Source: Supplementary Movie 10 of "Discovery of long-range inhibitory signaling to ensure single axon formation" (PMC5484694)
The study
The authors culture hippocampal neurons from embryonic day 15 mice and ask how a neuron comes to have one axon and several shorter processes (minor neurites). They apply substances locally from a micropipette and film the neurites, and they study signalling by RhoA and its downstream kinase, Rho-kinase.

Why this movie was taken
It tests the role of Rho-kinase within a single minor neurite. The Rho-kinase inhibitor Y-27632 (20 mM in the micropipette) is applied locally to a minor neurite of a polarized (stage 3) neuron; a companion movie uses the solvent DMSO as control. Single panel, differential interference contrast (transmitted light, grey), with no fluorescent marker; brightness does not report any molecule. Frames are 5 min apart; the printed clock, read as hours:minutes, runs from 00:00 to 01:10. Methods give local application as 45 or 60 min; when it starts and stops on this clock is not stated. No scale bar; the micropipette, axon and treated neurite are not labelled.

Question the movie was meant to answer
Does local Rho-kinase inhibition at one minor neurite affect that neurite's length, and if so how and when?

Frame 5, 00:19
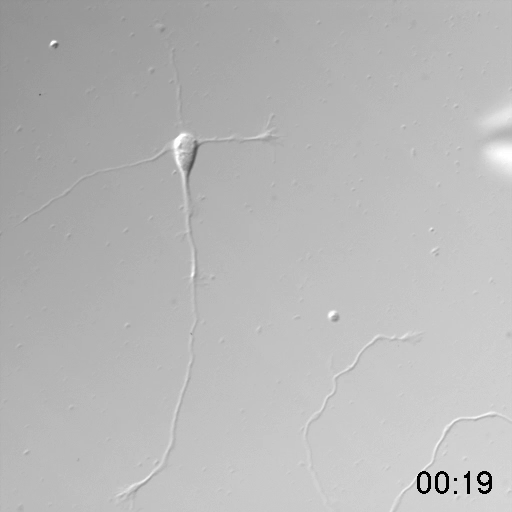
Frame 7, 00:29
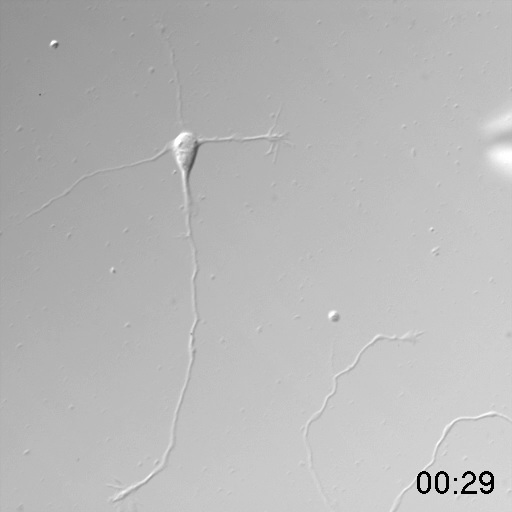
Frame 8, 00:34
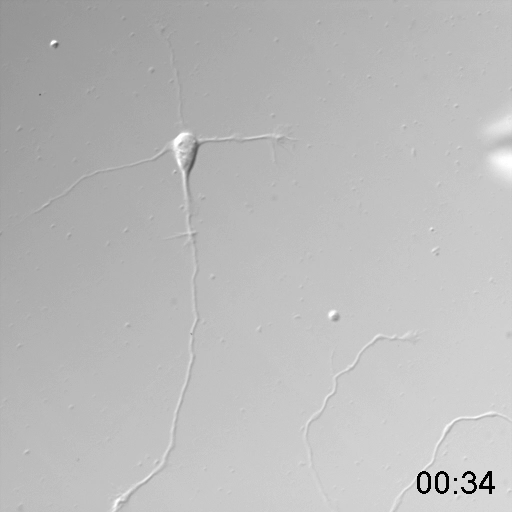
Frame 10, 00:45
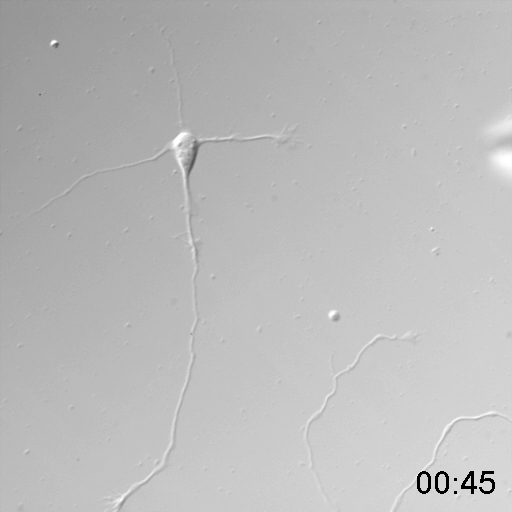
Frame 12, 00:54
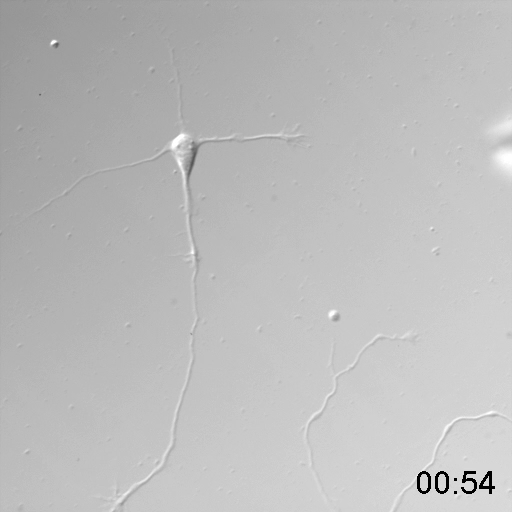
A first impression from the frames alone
Two successive growth-cone-like waves switch from a slow, hairy state to a fast, smooth state at about the same place on the axon. Seen: the first tuft creeps outward from 00:00 to 00:19, then by 00:25 is a thickening much farther along with few side protrusions. The second tuft creeps and stalls from 00:34 to 00:54, reaches nearly the same place by 00:59, and by 01:04 has jumped to nearly the place where the first one was at 00:25. The two jumps are about 40 min apart but start and end at similar positions. Established: growth-cone-like waves travel along neurites in culture and are actin-rich. Inference: the switch may be set by location rather than by the wave's age. Possible causes are a boundary in adhesion, shaft calibre, microtubule or cortical organisation near the proximal axon. Two waves could match by chance, and 5 min sampling hides the exact switch point. The background does not address this.

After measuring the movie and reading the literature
Axon waves speed up past one axon stretch
In one cultured neuron, both of the two growth-cone-like bulges that could be followed down the axon crept at first, then sped up several-fold over about the same stretch and lost their side hairs, but two waves cannot show whether place, time since appearance or steady acceleration set the change.

What is missing comes first: whether place or age sets the change cannot be decided from two waves filmed every 5 minutes in one axon, and no other movie opened supplies a replicate.

Young hippocampal axons carry growth-cone-like swellings, known as actin waves, from the cell body towards the tip. The movie was made to watch a different, drug-treated neurite, but two such swellings pass down this neuron's axon, and the first reader noticed that both seem to change gear at the same place.

The pixels support a change of gear in 2 of 2 trackable waves. After correcting 2 px of drift, kymographs of the straightened axon show the first wave creeping at about 1.2 µm/min for 20 minutes and then running at about 4 µm/min. The second creeps and stalls at about 0.5 µm/min and then reaches 3.7-5.1 µm/min. The micrometre scale is inferred from the optics. Both go from s about 93-96 to about 129-132 px in one frame interval, 40 minutes apart. Constant speed fits neither. The hairs also disappear, within one interval in the second wave but gradually, starting before the speed change, in the first.

That place sets the change does not follow. The fitted switches lie 8 µm apart, at 95 and 79 px, and the second wave was already at 2.0 µm/min over s=76-96 where the first still moved at about 0.9 (s=83-93). Fitted times after first sight, 20.9 and 23.5 minutes, agree as well as the positions do, and the first wave's true age is unknown. Smooth acceleration fits the second wave almost as well. For place: the second wave stalled and yet then took nearly the same fast path. The axon ahead has lower DIC contrast at s=100-140, perhaps a thinner stretch, but waves thicken the shaft behind them and stay fast where contrast recovers. A debris particle also lies beside the axon at s about 97.

The DMSO movie has a bulge that only creeps before the film ends. The photoactivation movies gave no clean replicate.

The paper does not mention these waves in the passages searched, although a tuft is visible in Fig. 5a. Waves at 2-3 µm/min, with shaft widening, are well described, and proximal neurite width is known to set how often they start. I found no place-linked speed change in the passages read; the founding papers were not found. This is a modest, real variation on a known behaviour; actin identity and cause are untested.

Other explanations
(1) Age- or size-gated acceleration, about 30%. For: fitted switch times after first view 20.9 and 23.5 min match as well as position; gradual loss of hairs in wave 1. Against: wave 1 was already present in frame 1, so its age is unknown; a weak signal at s=57 in frame 7 may make wave 2 about 5 min older. (2) Smooth acceleration, no switch, about 20%. For: exponential fit nearly equal for wave 2, whose speed rises 0.6, 2.0, 3.7, 5.1 µm/min. Against: wave 1 prefers a break. (3) Chance pairing of variable speeds, or a local substrate feature, about 5%: a debris particle lies beside the axon at s about 97 and the tuft extends beside or onto it in frames 5 and 13; an effect on speed is not shown. (4) Drift, repeated frames or changed frame interval: excluded by registration, frame differences and the even printed clock. (5) Drug onset: unlikely, the two changes are 40 min apart and the pipette faces another neurite; an effect on wave speed in general is not tested. (6) Wrong linking of separate waves: unlikely given one continuous track each, but not excluded for the 18-26 µm jumps.

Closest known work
Nearest opened: PMC5741660 (Mortal 2017; passages): hippocampal waves, mean 2.2 ± 0.4 µm/min, 2-3 per hour, with position-time plots; speed computed as distance over time; blebbistatin slows waves and strips their growth-cone shape. Same structures; left as new: a speed change over the same stretch in two successive waves of one axon (its plots were not viewed, so uneven speed could be visible there). PMC4805541 (Winans 2016; passages): waves at 2-3 µm/min that widen the shaft transiently; no place-dependent speed in the passages read. PMC5372798 (Tomba 2017; passages): proximal neurite width sets the interval between waves (27 ± 17 min on 2 µm stripes); concerns frequency and tip growth, not wave speed. PMC12457675 (2025; passages): actin-wave speed by substrate and age in culture, not position in one axon. PMC13538037 (2026; passages): soma-initiated waves in unpolarized neurons. PMC6168249 (abstract only): actin blobs in dendrites stall at future branch sites. Ruthel & Banker 1998/1999, Flynn 2009 and Katsuno 2015 were not found in the searches and not read.

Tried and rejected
Constant speed rejected for both waves. Drift and repeated frames rejected. Place against age: fitted, not separable. Sharp fixed point: weakened, since wave 2 speeds up about 8 µm earlier by centroid and leading edge, about 2 µm by trailing edge. Break against smooth rise: break favoured in wave 1 only. DIC contrast as a calibre map: confounded by the wave. Movie 9: slow phase only. Movies 6-8: no usable replicate; branch spurs spoil the Movie 6 trace. Not done: the other neuron's axon in this movie, the minor neurites, the earlier wave at s=163 (one frame only).

